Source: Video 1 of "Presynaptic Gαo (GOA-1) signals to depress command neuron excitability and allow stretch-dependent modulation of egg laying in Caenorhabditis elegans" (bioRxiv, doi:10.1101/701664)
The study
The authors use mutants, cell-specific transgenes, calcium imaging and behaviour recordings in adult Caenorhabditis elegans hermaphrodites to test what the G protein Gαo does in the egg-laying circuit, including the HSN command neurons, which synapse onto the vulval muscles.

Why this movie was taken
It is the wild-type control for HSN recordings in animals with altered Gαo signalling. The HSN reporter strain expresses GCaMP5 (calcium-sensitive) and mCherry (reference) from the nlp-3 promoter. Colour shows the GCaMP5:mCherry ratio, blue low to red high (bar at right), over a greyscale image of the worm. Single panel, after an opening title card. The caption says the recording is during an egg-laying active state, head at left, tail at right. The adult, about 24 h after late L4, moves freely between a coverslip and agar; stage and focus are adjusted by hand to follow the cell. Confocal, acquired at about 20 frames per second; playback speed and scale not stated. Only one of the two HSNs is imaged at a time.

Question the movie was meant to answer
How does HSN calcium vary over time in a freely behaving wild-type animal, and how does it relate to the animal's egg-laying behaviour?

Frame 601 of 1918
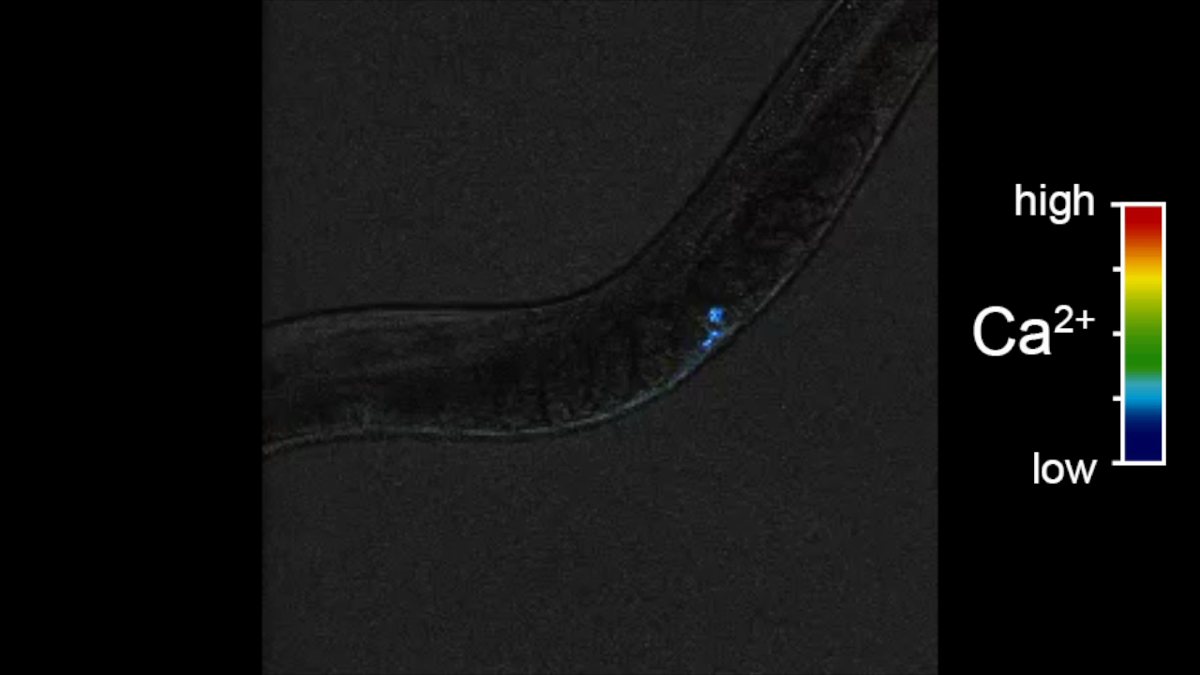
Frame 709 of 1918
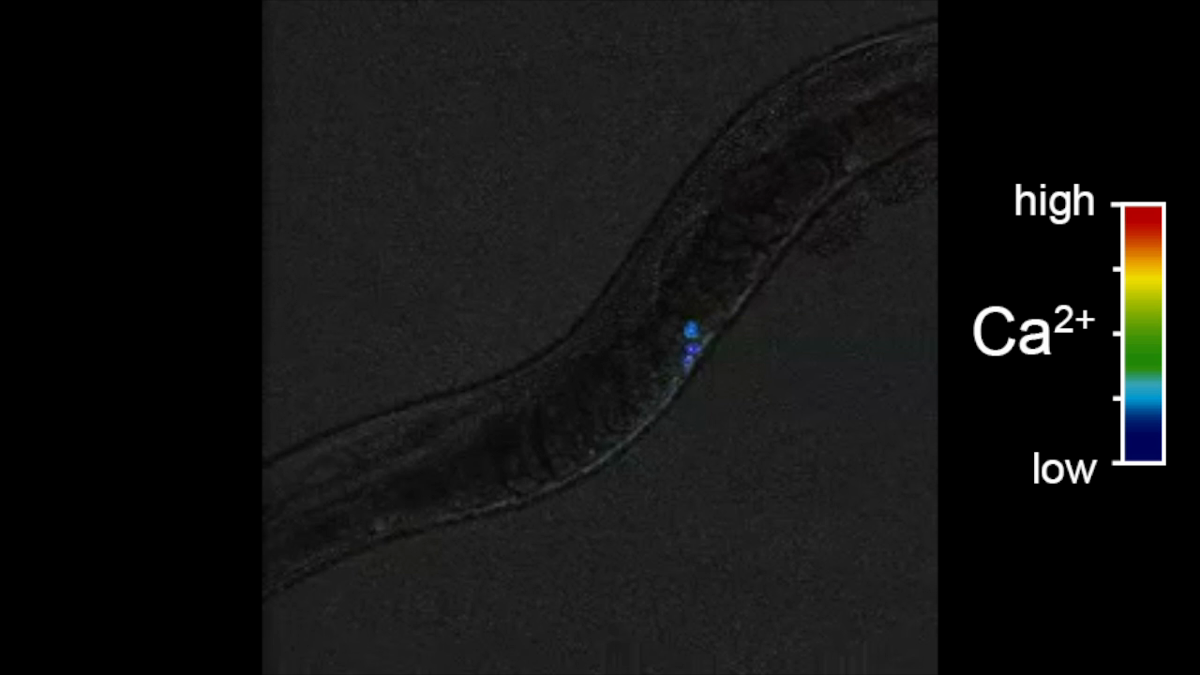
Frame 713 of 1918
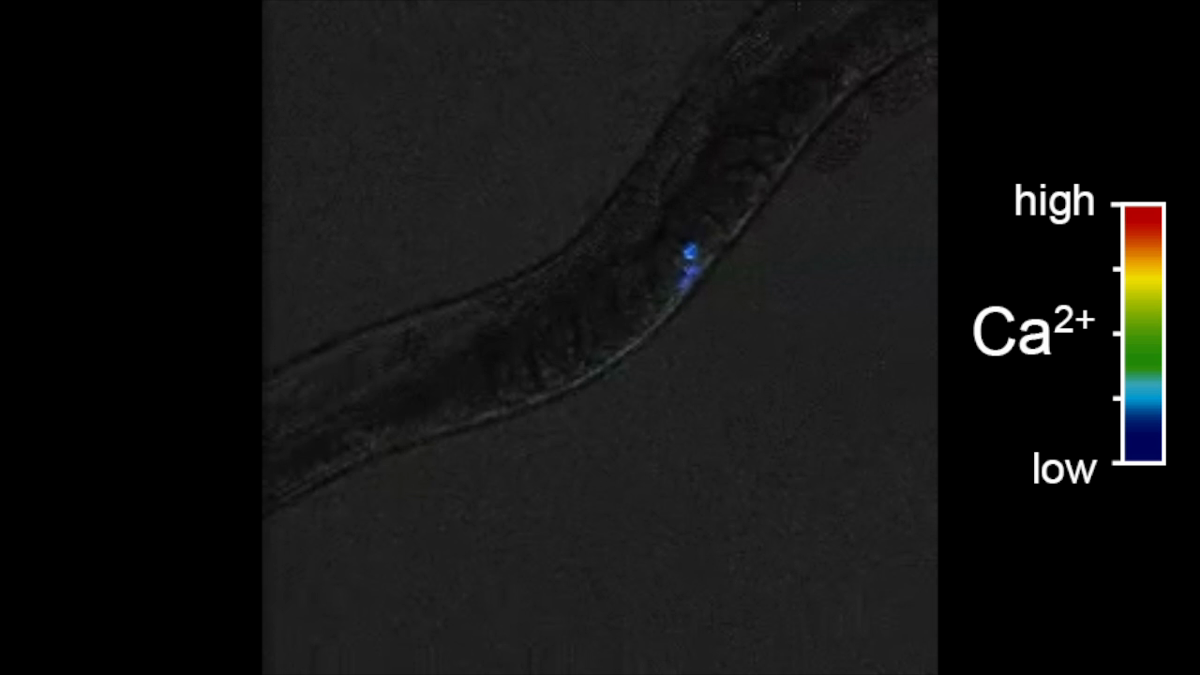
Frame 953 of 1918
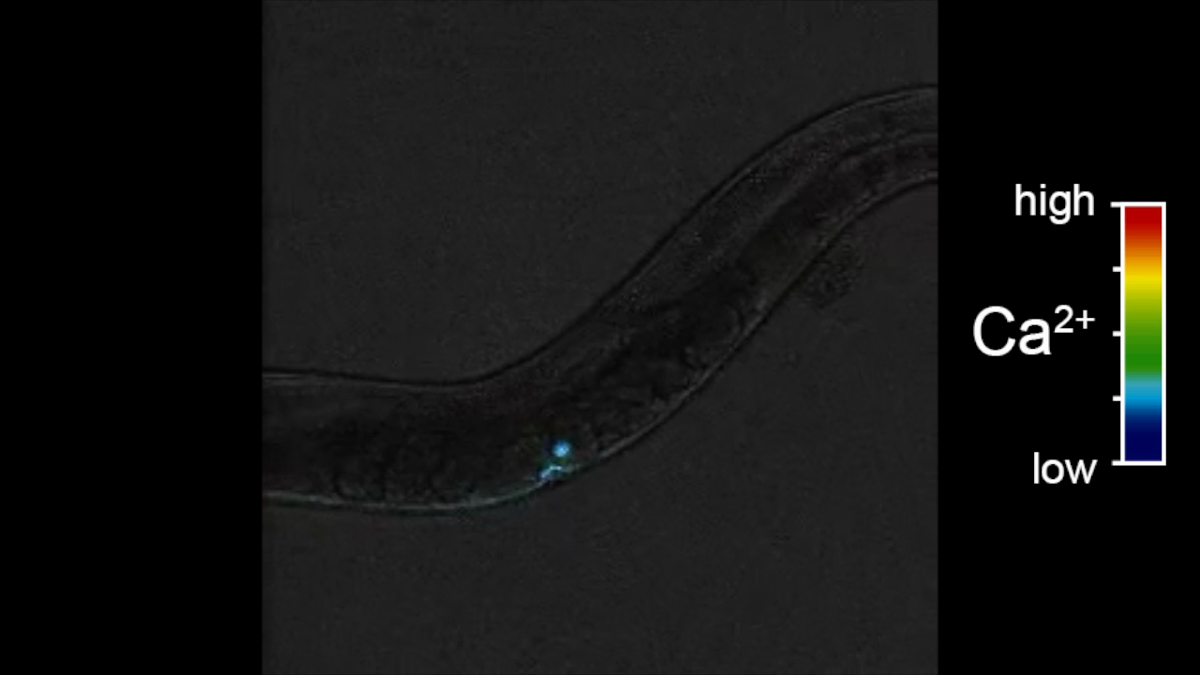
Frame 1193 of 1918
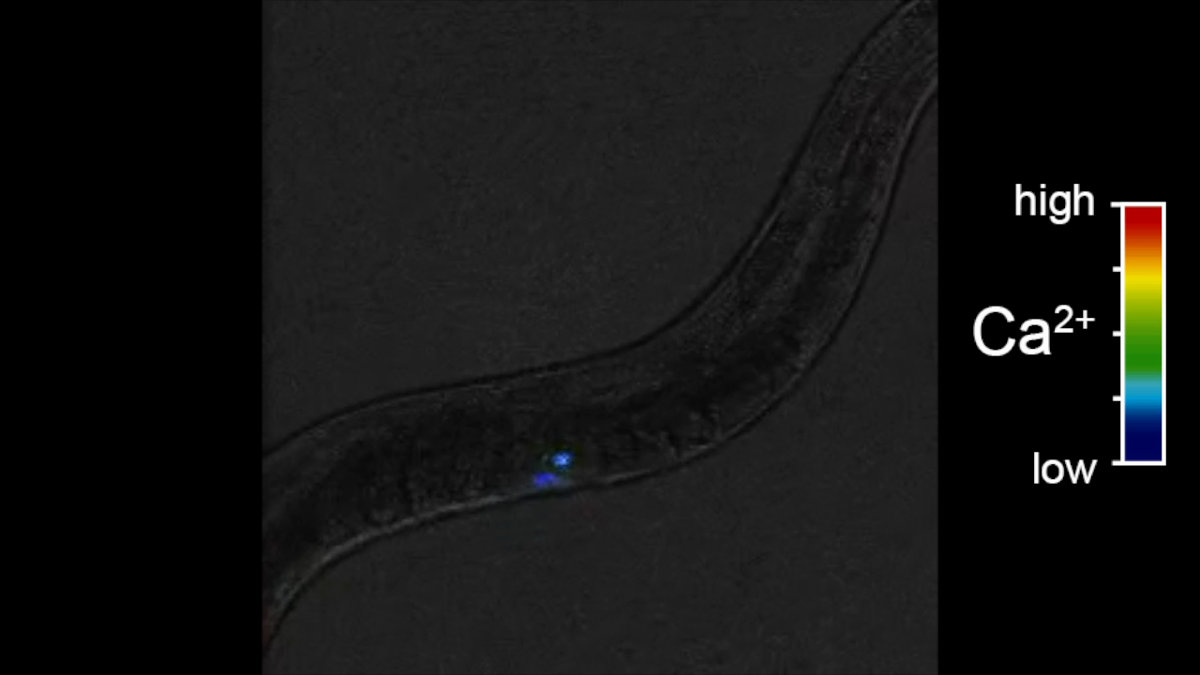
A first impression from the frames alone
The two HSN compartments swap order between the first transient and the later two. Seen: about 20 frames after the first laying (442) the cell body is nearly back to rest while the synaptic region and ventral axon line are still raised. At 879 the cell body is above the synaptic region; just after the third laying (1316) it is level with or above it, and at 1370 it is clearly above. Fixed geometry (slow soma, fast thin processes) predicts the same order each time, so it cannot be the whole explanation. Inference: soma and presynaptic calcium may be controlled partly independently, through prolonged axonal firing in the first transient, slowing soma clearance or store release with repeated firing, or local inhibition of the presynaptic region later in the burst. Gαo acting on presynaptic calcium channels is one candidate. Focus differences between the two compartments are the main mundane alternative.

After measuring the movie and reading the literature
Same calcium order, but one late crossover
In all three calcium events of this egg-laying neuron the synapses rise above the cell body and then fall to or below it, so the order does not swap; only the crossover came later in the first event, once, while the cell was dimmer, and its cause is open.

Limits first. There is one wild-type HSN movie, in display colours, so neither a raw two-channel test nor a repeat in other wild-type animals could be run. One test also went against my own first explanation.

HSN's cell body lies beside the vulva and its presynaptic branches lie on the vulval muscles. The first reader saw the synaptic region higher than the cell body after the first egg and the reverse after the second and third, and inferred partly independent control.

SEEN. In 3 of 3 transients the synaptic region rises above the cell body and then falls level with or below it. The order does not swap. What differs is when the lines cross: 172 frames after onset in the first transient, 112 and 104 in the next two. The reader's main comparison frames fall between these times and so catch opposite sides of one crossover. At matched lag the contrast is real in the display and survives five extraction choices.

CAUSE, UNTESTED OR FAILED. The cell body starts higher in events 2 and 3, and subtracting that offset removes their reversal. It does not explain the late first crossover. A filter fitted to the later events predicts the first worse than a flat line (R2 -0.49), and Video 2's two transients start with almost no offset yet cross at 80 and 112 frames. Slow soma recovery is a contributor at most.

Two causes remain. Both compartments are dimmer in the first event, and brightness recovers as the gap closes, which suggests focus; yet dim frames at rest show no such shift. Alternatively, presynaptic activity really lasted longer. One event cannot decide.

OTHER MOVIES. Over all HSN movies the order holds in 9 of 12 events: 3 of 3 here, 2 of 2 in goa-1(n1134), 4 of 4 with Pertussis Toxin in HSN. It fails in 3 of 3 in the goa-1 null animal, whose faint synaptic region is poorly tracked. A late first crossover appears in neither of the two measurable movies; with Pertussis Toxin crossovers run 64, 96, 80, 136. In those two animals, then, the synapse fell below the soma despite reduced or blocked Gαo signalling, which speaks against Gαo as the cause. The null animal leaves this open.

LITERATURE. Figures 2, 3 and 7 plot one HSN trace per animal and do not compare compartments. PMC10081309 imaged HSN soma, presynaptic region and axon together in immobilised animals and found accompanying peaks. What is left as new is a crossover time, late once. I score it low.

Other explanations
1. Focus or position change delays the apparent first crossover (about 40%). For: both compartments 12-20% dimmer, recovering as the gap closes; focus was adjusted by hand. Against: dim synapse frames at rest are not shifted to higher ratio (hue 233 vs 230-232, n=10 dim frames), soma width is unchanged (5.06 vs 5.03-5.04), the gap began to close while dim, and soma hue does not track brightness at rest (r 0.05-0.06).
2. Real prolonged or second presynaptic activity with quick soma fall in event 1 (about 30%). For: synaptic half-decay is later than the soma's only in event 1 (148 vs 96; 116 vs 160 and 140 vs 180 in the others); raised axon line at 413-449; fixed filter fails. Against: 1 of 3 events in one animal, not seen in Videos 2 or 4.
3. Gαo inhibiting the presynaptic region later in the burst (under 10%). Against: the synapse still falls below the soma in 4 of 4 Pertussis Toxin events and 2 of 2 goa-1(n1134) events (one animal each). Not excluded: n1134 is hypomorphic, and the null animal lacks the early synapse-high phase (0 of 3), which could be poor tracking or a real difference.
4. Steady change with position in burst (about 10%). Against: Video 4 gap at lag 95-150 minus its start is +67, +56, +60, +90, and crossovers 64, 96, 80, 136 get later, not earlier.
5. Display colour or extraction (under 10%). Five extraction choices agree.

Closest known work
Nearest: PMC10081309 (opened, passages only; figure image not seen): simultaneous calcium imaging of HSN soma, vulval presynaptic region and distal axon in immobilised animals; peaks in each compartment accompany peaks in the others (its Fig. 5B-C). Same: compartments fire together. Left as new: relative height, crossover time and position in a burst in a freely moving animal, not described in the passages read.
PMC5142809 (opened, passages only): HSN reporter from the same group and transgene; transients peak about 2 s before egg release and decay slowly; no soma-synapse comparison in the passages read.
PMC6664352 (search opening only): review of soma, axon and dendrite calcium signals.
PMC2887794 (search opening only): HSN circuit model.

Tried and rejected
My earlier reading that slow soma recovery explains most of the swap: withdrawn after a check. Comparing the reader's frames directly: they lie about 105, 118, 103 and 157 frames after onset, in events with different crossover times. Slow build-up of soma calcium as a general rule: not supported; in Video 2 soma returns to rest (213 then 221), in Video 4 the pre-onset soma shows no trend (119, 149, 125, 136), and late in the main movie soma hue drifts back to about 222 (plot). Synapse leading in time: half-rise leads by 4-8 frames in the main movie and Video 4, but 0 in Video 2, with frames kept only every 4, so not claimed. Dimming alone raising the ratio: not seen at rest, not excluded, since no equally dim frames exist in later transients. Tracker errors near 629-641 and 1201 were left out of the filter fits. Playback rate is unknown, so lags are file frames.

